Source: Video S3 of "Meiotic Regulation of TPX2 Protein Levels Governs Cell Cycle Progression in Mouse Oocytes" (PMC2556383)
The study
The authors study TPX2, a microtubule-associated protein and target of the small GTPase Ran, in mouse oocytes, which lack centrioles. They inject siRNA into prophase-arrested oocytes, hold them there for 2 or 5 hours, then release them from the drug milrinone so that meiotic maturation can proceed, and film them.

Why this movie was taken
It is the control for the TPX2 knock-down movies. The oocyte comes from a transgenic mouse line expressing GFP-tagged β-tubulin (shown in grey), which reports microtubules as well as unassembled tubulin in the cytoplasm. It was injected with a control siRNA and held in prophase for 5 hours (siCo-5h). Single fluorescence panel, 20X objective, CCD camera; one image every 20 min, 48 frames. Times are relative to germinal vesicle (nuclear envelope) breakdown; the first frame has no printed time and the last reads 15 h (printed lower right, although the caption says lower left). No scale bar.

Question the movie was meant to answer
How are microtubules organised over time in a maturing oocyte that received control siRNA?

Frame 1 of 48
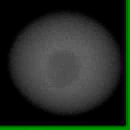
This mouse oocyte is still in prophase I arrest or only just leaving it. Its nucleus, the germinal vesicle, excludes GFP-β-tubulin and shows as a dim, round area near the cell centre, so the nuclear envelope is probably still a working barrier. That fits the timing: 48 frames at 20 min, the last labelled 15 h, put this one no more than about 40 min before breakdown. The surrounding cytoplasm glows smoothly, with no asters or spindle. Most of the visible signal is probably unassembled tubulin plus a fine interphase network that a 20X widefield image cannot resolve, and the fading toward the edge largely reflects the thinner cell there.

In other work, milrinone keeps cAMP high and CDK1 inactive; washing it out lets CDK1 rise and the envelope break down. Lacking centrioles, the oocyte then nucleates microtubules from many acentriolar organizing centres and around chromosomes. RanGTP, which frees factors such as TPX2 from importins, boosts this growth but is not essential for a bipolar first spindle in mouse (PMC5674873). The spindle then moves to the cortex so that division yields a small polar body and a large egg.

Control siRNA should leave TPX2 intact, so this cell sets the baseline: when microtubules assemble, how the spindle forms, and whether it divides, against which the knock-downs can be judged.

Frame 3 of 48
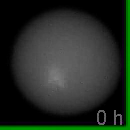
The oocyte has broken down its germinal vesicle and begun assembling microtubules. The nuclear area that excluded GFP-β-tubulin filled to the level of the cytoplasm within one 20-min step, so the envelope barrier failed and tubulin entered. About 20 min later, a small, irregular mass brighter than the surrounding cytoplasm appears toward one side of the former nucleus. Refilling alone would only even out the signal, so this excess points to polymer locally concentrating tubulin.

In other work, CDK1 dismantles the lamina and pores, and acentriolar organizing centres gather near the condensing chromosomes, where RanGTP also promotes assembly. Either source could feed this mass; chromosomes are unlabelled, and 20X cannot separate individual asters. It has no clear poles yet, so it is probably an early microtubule ball rather than a spindle.

The clock already read 0 h one image earlier, the first without a visible nucleus, so breakdown came within 20 min of the first frame and this mass appeared some 20 to 40 min after it.

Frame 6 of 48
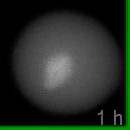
The oocyte is polymerising microtubules quickly in the hour after breakdown. The mass gains GFP-β-tubulin at every step and grows from a faint patch into a dense body about a third of the cell's diameter in length, spreading toward the cell centre. This sustained gain supports continued nucleation, because tubulin merely refilling the nuclear space would have levelled off. The surrounding cytoplasm dims slightly, perhaps as free tubulin is drawn into polymer, though bleaching could do the same.

The mass also became longer than wide and briefly tapered at one end before broadening again. The taper may be an organising centre joining the main mass, and the elongation need not mean bipolarity, since neither end is focused. In other mouse oocytes, Aurora A and Plk4 at organising centres start this growth and RanGTP strengthens it (PMC5674873); motors such as kinesin-5 later sort the ball into two poles.

The clock turns to 1 h only now, 80 min after the first image without a nucleus, so its whole-hour labels may run up to 20 min behind the true time since breakdown.

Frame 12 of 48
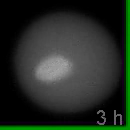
The oocyte has moved from rapid microtubule assembly to reorganising what it has built. Between 1 and 3 h, the irregular mass becomes a compact, smooth-edged oval while its size and GFP-β-tubulin signal change little, so polymer gain and loss are probably approaching balance. The narrow end fills out within the first 40 min, consistent with peripheral microtubules or an organising centre being drawn into the main body.

The oval keeps one long axis, which turns by roughly 40° over the two hours, while its centre stays off-centre in the cell and barely shifts. The microtubule array may be rotating or remodelling internally; rotation of the whole oocyte is also possible, since its round outline offers no landmark.

Both ends remain broad, so bipolarity is likely developing but unproven. In other work, kinesin-5 sorts microtubules outward at this stage, and acentriolar poles are often blunt. Sustained migration to the cortex has not begun.

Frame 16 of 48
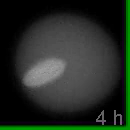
The oocyte is reshaping its microtubule mass into a spindle and beginning to move it toward the nearest cortex. Between 3 h and just after 4 h, the oval lengthens by about a fifth and narrows, becoming more than twice as long as wide. Its projected area and GFP-β-tubulin signal change little, so existing polymer is probably being sorted into antiparallel arrays more than added. Tilting into the focal plane could lengthen its image but would not narrow it. The shape now strongly suggests bipolarity, with kinesin-5 sliding the likely driver from other work, although both ends stay blunt.

The end facing the cortex advances furthest, nearly reaching the cell margin, and the opposite end follows by about half as much. The array is therefore translocating as well as elongating, roughly along its long axis. In other mouse oocytes, formin-2-nucleated actin and myosin drive this migration; actin is unlabelled here. An already off-centre start leaves only a short journey.

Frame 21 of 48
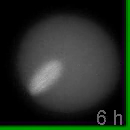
The oocyte is holding a bipolar-looking spindle near the cortex and compacting it, with no sign of anaphase by 6 h. The spindle keeps nearly the same length, but most clearly in the last 20 to 40 min it narrows and its GFP-β-tubulin signal rises slightly, so its microtubules are probably being bundled more tightly. Rolling or a focus shift could also slim the image. In other work, crosslinkers and motors, with TPX2 among the contributors, tighten the meiosis I spindle while kinetochores are still gaining stable attachments.

The advance toward the cortex has largely stalled: the outer pole stays at the margin, and the spindle's centre is hardly farther from the cell centre. The axis turns by about 20° while the spindle shifts around the cell in the same sense, its inner pole remaining near the middle. Whole-oocyte rotation could explain much of this, as could cortical actin forces on the outer pole.

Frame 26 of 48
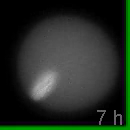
The oocyte now brings the rest of its spindle closer to the cortex, and the spindle shortens as it does so. From just past 6 h to late in the seventh hour, the outer pole stays at the margin while the inner pole, which had sat near the cell's middle, draws outward. The spindle's centre therefore resumes its outward shift, mostly through shortening rather than transport of the whole array.

The spindle loses roughly a fifth of its length, fastest in the last 40 min, with little change in width and slightly denser GFP-β-tubulin at the end. This could reflect denser packing or inner-pole microtubules depolymerising or being pulled in; tilting out of the focal plane would also shorten and brighten its image.

In other work, mouse oocytes reach anaphase I some 8 to 10 h after breakdown, so this may be late metaphase. No midzone gap or polar body bulge is visible, so anaphase cannot be called.

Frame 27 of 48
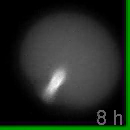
The oocyte has probably entered anaphase I, about 8 h after breakdown. In a single 20 min step, the spindle loses about a third of its width while its length holds or rises slightly, and GFP-β-tubulin becomes markedly brighter along the middle while the outer end at the cortex fades. This is much faster than the earlier compaction and suggests that microtubules are being bundled into a central spindle as the outer pole thins. In other mouse oocytes, anaphase I takes about 25 min, the spindle lengthening first and its midzone narrowing second (PMC6168559). APC/C activation lowers CDK1 activity and frees separase, after which PRC1 and kinesins bundle the midzone microtubules.

The cell margin beside the outer pole also looks flattened and drawn inward, which could be the first cortical contraction ahead of polar body formation. The spindle has shifted somewhat around the cell and turned by about 10°, as it would if the whole oocyte rolled. Rolling or a focus change could add to the slimming, and unlabelled chromosomes leave segregation unseen. No distinct polar body or furrow across the spindle is visible yet.

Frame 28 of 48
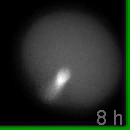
The oocyte is probably moving further into anaphase I, because its spindle is becoming strongly uneven along its length rather than simply thinner. In 20 min, GFP-β-tubulin concentrates into a compact, dense patch about a third of the way from the inner pole, while the outer half fades well below it. Overall length hardly changes, and the inner end stays broad and blunt.

The dense patch may be an early central spindle, where overlapping antiparallel microtubules are bundled as the outer half-spindle loses polymer. In other work, PRC1 and kinesin-4/6 motors build this overlap, which then helps position the furrow. Its off-centre position makes that identification uncertain; the outer half tilting or moving out of focus, perhaps as the cortex begins to protrude, could produce the same asymmetry.

The fading seen at the outer end one image ago has therefore spread inward, but no polar body or furrow is distinct, and unlabelled chromosomes keep segregation an inference.

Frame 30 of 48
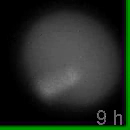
The oocyte's spindle loses its dense core and becomes a weak, two-lobed array while the cortex begins to bulge over its outer end, consistent with later anaphase I and the start of polar body formation. Most of the GFP-β-tubulin contrast goes within the first 20 min; the next step leaves one diffuse lobe at the cortex, another at the inner end and a fainter bridge between them. The lobes may be separating half-spindles, and the array looks slightly longer, as it would if sliding motors were pushing its ends apart.

Microtubule depolymerisation as CDK1 activity falls could explain the dimming, but the broader, softer outline suggests the spindle has also left focus, so polymer loss cannot be measured. The array has turned by about 30°, in line with whole-oocyte rotation or cortical pulling.

A stable central spindle should stay dense through telophase, so the earlier identification of the patch as midzone is now weaker; it may have been an inner half-spindle or a projection effect. By 9 h the margin rounds out over the cortical lobe, standing a few per cent of the cell radius above flattened shoulders on either side. In other mouse oocytes, falling CDK1 activity triggers actin that drives the anaphase spindle into the cortex and makes it protrude (PMC6168559). No cleft yet separates this bulge from the oocyte.

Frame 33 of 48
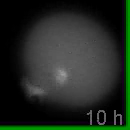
The oocyte is completing anaphase I and pushing out its first polar body, with its spindle now split into two separate microtubule masses. Between 9 h and 10 h the bridge between the lobes fades and is no longer distinguishable, while the cortical lobe moves outward and the inner one stays at about the same depth. That divergence fits chromosome sets parting, and it strengthens the earlier anaphase reading.

The cell margin over the cortical mass bulges further at each step, standing about a fifth of the cell radius proud of its flanks by 10 h. The mass flattens into a wedge inside this bulge, and a dark notch beside it in the last 20 min may be part of the cleft. The bulge is therefore the emerging polar body, though its boundary with the oocyte is not yet closed. The wedge could be the polar body's half-spindle or a midbody remnant.

The inner mass becomes compact and regains GFP-β-tubulin, fastest at the end. Refocusing may contribute, but in other mouse oocytes CDK1 rises again without an intervening interphase and a bipolar spindle reassembles rapidly (PMC4418673), so this is possibly early assembly of the meiosis II spindle around the retained chromosomes.

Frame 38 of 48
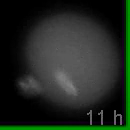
The oocyte has extruded its first polar body and built a meiosis II spindle. Between 10 h and about 11 h 40 min, the cortical microtubule mass moves outward into a distinct lobe set off by a cleft, supporting completed division, though abscission cannot be resolved. The earlier wedge was therefore at least partly polar body tubulin. GFP-β-tubulin there stays irregular, with a transient tail toward the oocyte that may be a midbody remnant.

The retained mass roughly doubles in length, mostly within 40 min, then holds its bipolar-looking, blunt shape. Meiosis I took hours to reach that form. The new spindle probably starts from inherited microtubules and poles, with RanGTP and kinesin-5 aiding assembly. Its peak signal drops as it lengthens, so an end-on spindle tipping into view could contribute.

The axis swings repeatedly, finally lying roughly parallel to the nearest cortex. In other mouse oocytes, metaphase II spindles adopt this orientation and await fertilisation; arrest is not yet demonstrated here.

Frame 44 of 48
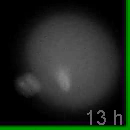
The oocyte still holds a single bipolar-looking spindle two hours on, with no midzone gap, furrow or second polar body. This strengthens the case for metaphase II arrest, which in other work depends on Emi2 restraining APC/C and keeping CDK1 active until fertilisation.

The spindle is not static. It keeps its length until just past 12 h, then loses roughly a quarter of it within about 40 min and holds steady. The end farther from the polar body draws back from the margin. Microtubules may be shortening or packing more tightly, but GFP-β-tubulin brightens little and the deeper end stays blurred, so tilting out of the focal plane could explain much of it. The axis turns by about 20°, mostly before 13 h, and now lies oblique to the nearest cortex, so the parallel orientation I described was not settled.

The polar body rounds up and its margin becomes clearer. Its tubulin remains patchy, without a recognisable spindle, consistent with completed separation, though abscission stays unresolved.

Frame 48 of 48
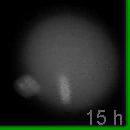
The oocyte ends the movie with an intact meiosis II spindle, now closer to the margin, and no sign of anaphase. By 15 h it has held this state for over three hours after polar body extrusion, as expected of metaphase II arrest, although no fertilisation or activation test was made.

The spindle shifts outward as a whole. In one step after 14 h 20 min it regains roughly a fifth of its length, slims and then holds, and by 15 h its deeper end is sharper. GFP-β-tubulin does not brighten, so the spindle probably tilted back into the focal plane, making the earlier shortening more likely tilt than depolymerisation. Its axis points almost straight at the nearest visible margin rather than along it, so the expected parallel anchoring is not confirmed; cortex above or below is unseen.

The polar body persists without a recognisable spindle. This control thus sets the baseline: microtubule mass within the first hour, bipolar-looking spindle by about 4 h, probable anaphase from 8 h, and a second spindle before 12 h.

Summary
A mouse oocyte lacks centrioles, so it must organise microtubules from acentriolar centres and chromosomes. In other work, CDK1 starts this process, RanGTP frees assembly factors such as TPX2 and boosts microtubule growth without being essential for a bipolar first spindle (PMC5674873), and motors sort the polymer into two poles.

Here the germinal vesicle excluded GFP-β-tubulin no more than 20 min before breakdown, then filled as its envelope failed. A microtubule mass appeared 20 min after that, still in the 0 h period, grew quickly for an hour and became a compact oval by 3 h. By about 4 h it had elongated into a bipolar-looking spindle that approached the cortex, where it compacted and later shortened. At about 8 h it narrowed abruptly, the first sign of probable anaphase I. Between 9 and 10 h two microtubule masses separated and the cortex bulged over the outer one; over the next 100 min this became a distinct polar body. The retained mass formed a second bipolar-looking spindle before 12 h and kept it to 15 h, consistent with metaphase II arrest.

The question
This movie partly answers the question. It clearly shows the sequence in this control oocyte: diffuse tubulin (frame 1), a first mass in the 0 h period (frame 3), an oval (frames 6–12), an elongated spindle near the cortex (frames 16–26), separating masses and an emerging polar body (frames 30–33), then a polar body and a second spindle (frames 38–48). Control siRNA and 5 h of arrest therefore did not prevent spindle assembly or polar body extrusion here.

Bipolarity is inferred from shape, and anaphase timing is probable because chromosomes are unlabelled; the printed hours may also lag by up to 20 min. Individual organising centres are unresolved. One cell cannot show normal variation. In the companion siTPX2 movie with the same reporter, the array elongates but stays central, then shortens and weakens, and no polar body forms. That contrast fits a need for TPX2, but it rests on one cell each.

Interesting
1. The second spindle elongated within about 40 min, whereas the first took about 4 h. Inherited microtubules, poles and already abundant assembly factors could explain this. I am moderately sure of the difference, though tilt may exaggerate it. Confocal stacks with labelled chromosomes and poles, plus complete cold depolymerisation after polar body extrusion, would test whether inherited polymer provides the head start.

2. The polar body is about as bright as the much thicker oocyte, or brighter, in widefield at 15 h. It may have a high concentration of tubulin, some perhaps in persistent polymer. The signal is clear, its cause uncertain. Confocal concentration measurements, a volume marker and photobleaching would separate free tubulin from stable microtubules.

3. The spindle lost about a third of its width in one 20-min step at about 8 h while brightening. This could mark rapid bundling at anaphase onset. I have moderate confidence, since rolling or refocusing could contribute. Imaging every minute with chromosome and securin reporters would show whether thinning follows APC/C activation.

